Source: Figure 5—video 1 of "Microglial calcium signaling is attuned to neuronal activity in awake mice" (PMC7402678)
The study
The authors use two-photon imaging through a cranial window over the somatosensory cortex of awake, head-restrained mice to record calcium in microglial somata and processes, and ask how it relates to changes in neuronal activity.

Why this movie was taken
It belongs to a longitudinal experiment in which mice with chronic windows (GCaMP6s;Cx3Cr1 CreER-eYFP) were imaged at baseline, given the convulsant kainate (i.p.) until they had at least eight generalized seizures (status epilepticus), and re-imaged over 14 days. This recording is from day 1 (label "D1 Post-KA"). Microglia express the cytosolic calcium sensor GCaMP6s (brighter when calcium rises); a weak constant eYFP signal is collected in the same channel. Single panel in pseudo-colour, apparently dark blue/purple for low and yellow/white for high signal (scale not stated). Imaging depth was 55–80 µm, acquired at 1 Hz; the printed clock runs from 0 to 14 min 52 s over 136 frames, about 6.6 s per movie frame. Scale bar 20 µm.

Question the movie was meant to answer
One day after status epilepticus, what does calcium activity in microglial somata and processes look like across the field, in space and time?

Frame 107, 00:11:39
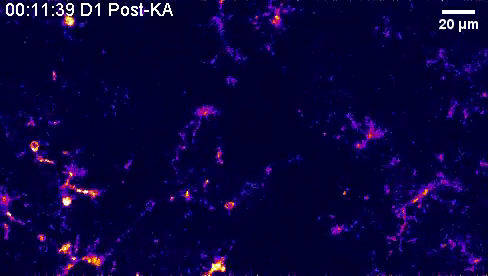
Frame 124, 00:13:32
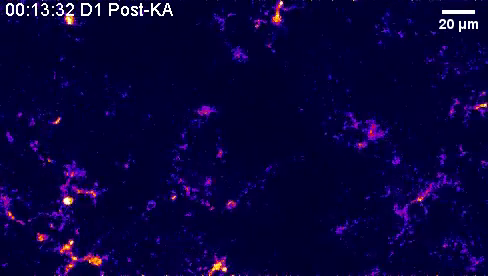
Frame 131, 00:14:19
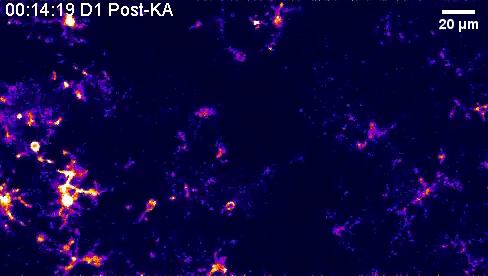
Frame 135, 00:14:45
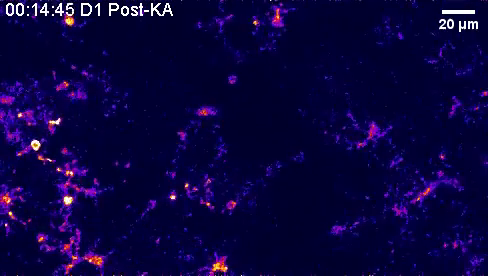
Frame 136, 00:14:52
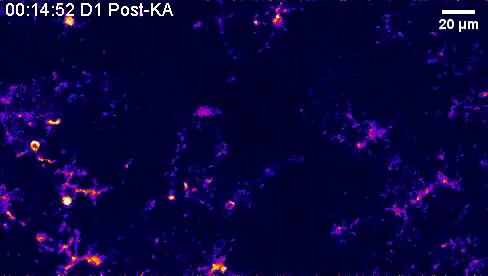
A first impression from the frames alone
Stable ring-shaped bulbs that also act as preferred calcium hotspots. Seen: several swellings about 5-6 µm wide show a bright rim and dim centre, keep their positions, and repeatedly flash or stay bright after the parent arbor dims; the left-hand bulb's rim is still near saturation at 14:45-14:52 as the soma recovers. Known: microglia can engulf material in pouches at process endings ('ball-and-chain'), and cytosolic GCaMP is excluded from membrane-bound compartments. Inference: they may be phagocytic or contact pouches with local calcium control. Vacuolated swellings from injury, or loops around a small neurite or capillary, also fit. No cargo is visible.

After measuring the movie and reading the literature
Hollow bulbs on microglia after seizures
In one recording made a day after seizures, three of six bulb-like spots on microglial branches were hollow rings about 6 micrometres wide that stayed in place; they were not measurably more active than other branches, and what they hold is unknown.

What is untested comes first. One optical plane and one colour channel cannot show cargo, lysosomes, vessels or depth, and no baseline movie of the same animals is available. The test that could be run on activity went against the claim.

In this single field, three of six candidate bulbs (A, C and E) are rings on microglial processes: core brightness 63-67% of the rim and outer width 5.8-6.4 µm. A fourth, W, may be a branch loop at the frame edge. The bulb on the central diagonal process and one near the left edge are solid. The rings are not late products: all three lie at the same positions in the first 58 frames and afterwards, by eye, while the field drifts by 0.2 pixel at most.

They are not shown to be preferred hotspots. Most bright periods follow the wave that sweeps the field from about frame 60. Two of three rings flash alone before it, C at frame 29 and E at frames 51 and 55, but so do 9 of 27 ordinary regions, and A does not. At the end, A brightens two frames before the neighbouring arbor and outlasts it: one ring, one event. C starts early too but fades, and E barely responds. Mean activity of E is below the control median, and no ring exceeds the controls' 90th percentile. With three rings and a saturating display, a modest excess could be missed.

A seizure effect is unproven. Several stable-coloured rings appear in another printed day-1 field, yet none was clear in the second day-1 movie, nor in the baseline or isoflurane movies. An automatic detector found no enrichment here, but was too unspecific to use.

The source paper shows rings C and E in Figure 5D, in this movie's own lower-left cell, without comment in the passages found. The nearest paper I opened describes phagocytic pouches at branch ends in kainate epilepsy, with fewer pouch-bearing dentate microglia on day 1 in a different model. What remains new is small: three ring-shaped swellings followed live with a calcium signal. A later paper linking microglial P2Y6 calcium to phagocytosis is known to me only through a review and may already cover this.

My commitment: hollow or cup-like swellings, about 75%; phagocytic pouches specifically, about 45%; pouches with their own calcium control, about 7%. Vacuoles and loops around small structures stay open. Z-stacks with cargo, lysosome and vessel labels, and bulb counts in the same animals before and after kainate, would decide.

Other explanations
(1) Vacuolated or dystrophic swelling without cargo, about 25%. For: day 1 after excitotoxic seizures. Against: the stalk of C looks intact. Untested; needs EM or CD68.
(2) Process loop around a neurite, small cell or capillary in one plane, about 20%. For: W lies beside a thick branch; Fig 6-supp 1A shows a large process ring that I read as perivascular. Against: A, C and E are small and closed. Untested; needs a z-stack.
(3) Small soma with a dim nucleus, about 7%. For: S looks ring-like when dim. Against: C is a process ending.
(4) Display, clipping or compression artefact, under 3%. For: the movie saturates. Against: the core is darker than the rim in several frames and rings are in the published grey-scale averages.
(5) Bulb activity is ordinary process activity riding on a regional wave, about 85% against special local control. For: A correlates 0.76 with the S arbor over the movie and 0.68 in frames 99-136; ring metrics lie in the control range and 9 of 27 controls also have pre-wave events. Against: isolated flashes in C and E; A leading and outlasting the arbor once.

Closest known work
Nearest opened: PMC4881984 (passages), phagocytic pouches and ball-and-chain engulfment in kainate epilepsy and human MTLE. Same: pouches at terminal or en passant branches. Differs: fixed tissue, labelled cargo, no calcium in the passages read, fewer pouch-bearing cells at day 1. Left as new: only that ring-shaped swellings can be followed live with a calcium signal for 15 min, in 3 structures.
PMC5237828 (passages opened): process convergence after systemic kainate. Same: cortex in vivo; it mentions bulbous contacts from other work. Differs: transient aggregations at 2 h.
PMC11880064 (review, passages opened): cites Umpierre et al. 2024 on P2Y6-controlled microglial calcium in epilepsy.
PMC11189754 (that primary paper; NOT opened): its title links calcium to phagocytosis; it may already show pouch calcium, so novelty of a calcium link is unresolved.
PMC7402678 (source, passages and figures opened): shows the rings without comment.

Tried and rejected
An automatic ring detector found A, E and C but also fired on many noise or mesh positions: 42 clusters in the awake baseline and 102 under isoflurane (seen in two or more blocks), against 20 in this movie. By that measure rings are not enriched here; it is unspecific and was not used. A by-eye montage replaced it, not blinded. Centroid stability was computed but its output was truncated. Drift was excluded. B and D were rejected as rings. The matched-ROI hotspot test found no clear excess; with 3 rings and a display-mapped, saturating signal its power is low. Ring A could not be assigned to a parent cell with certainty.

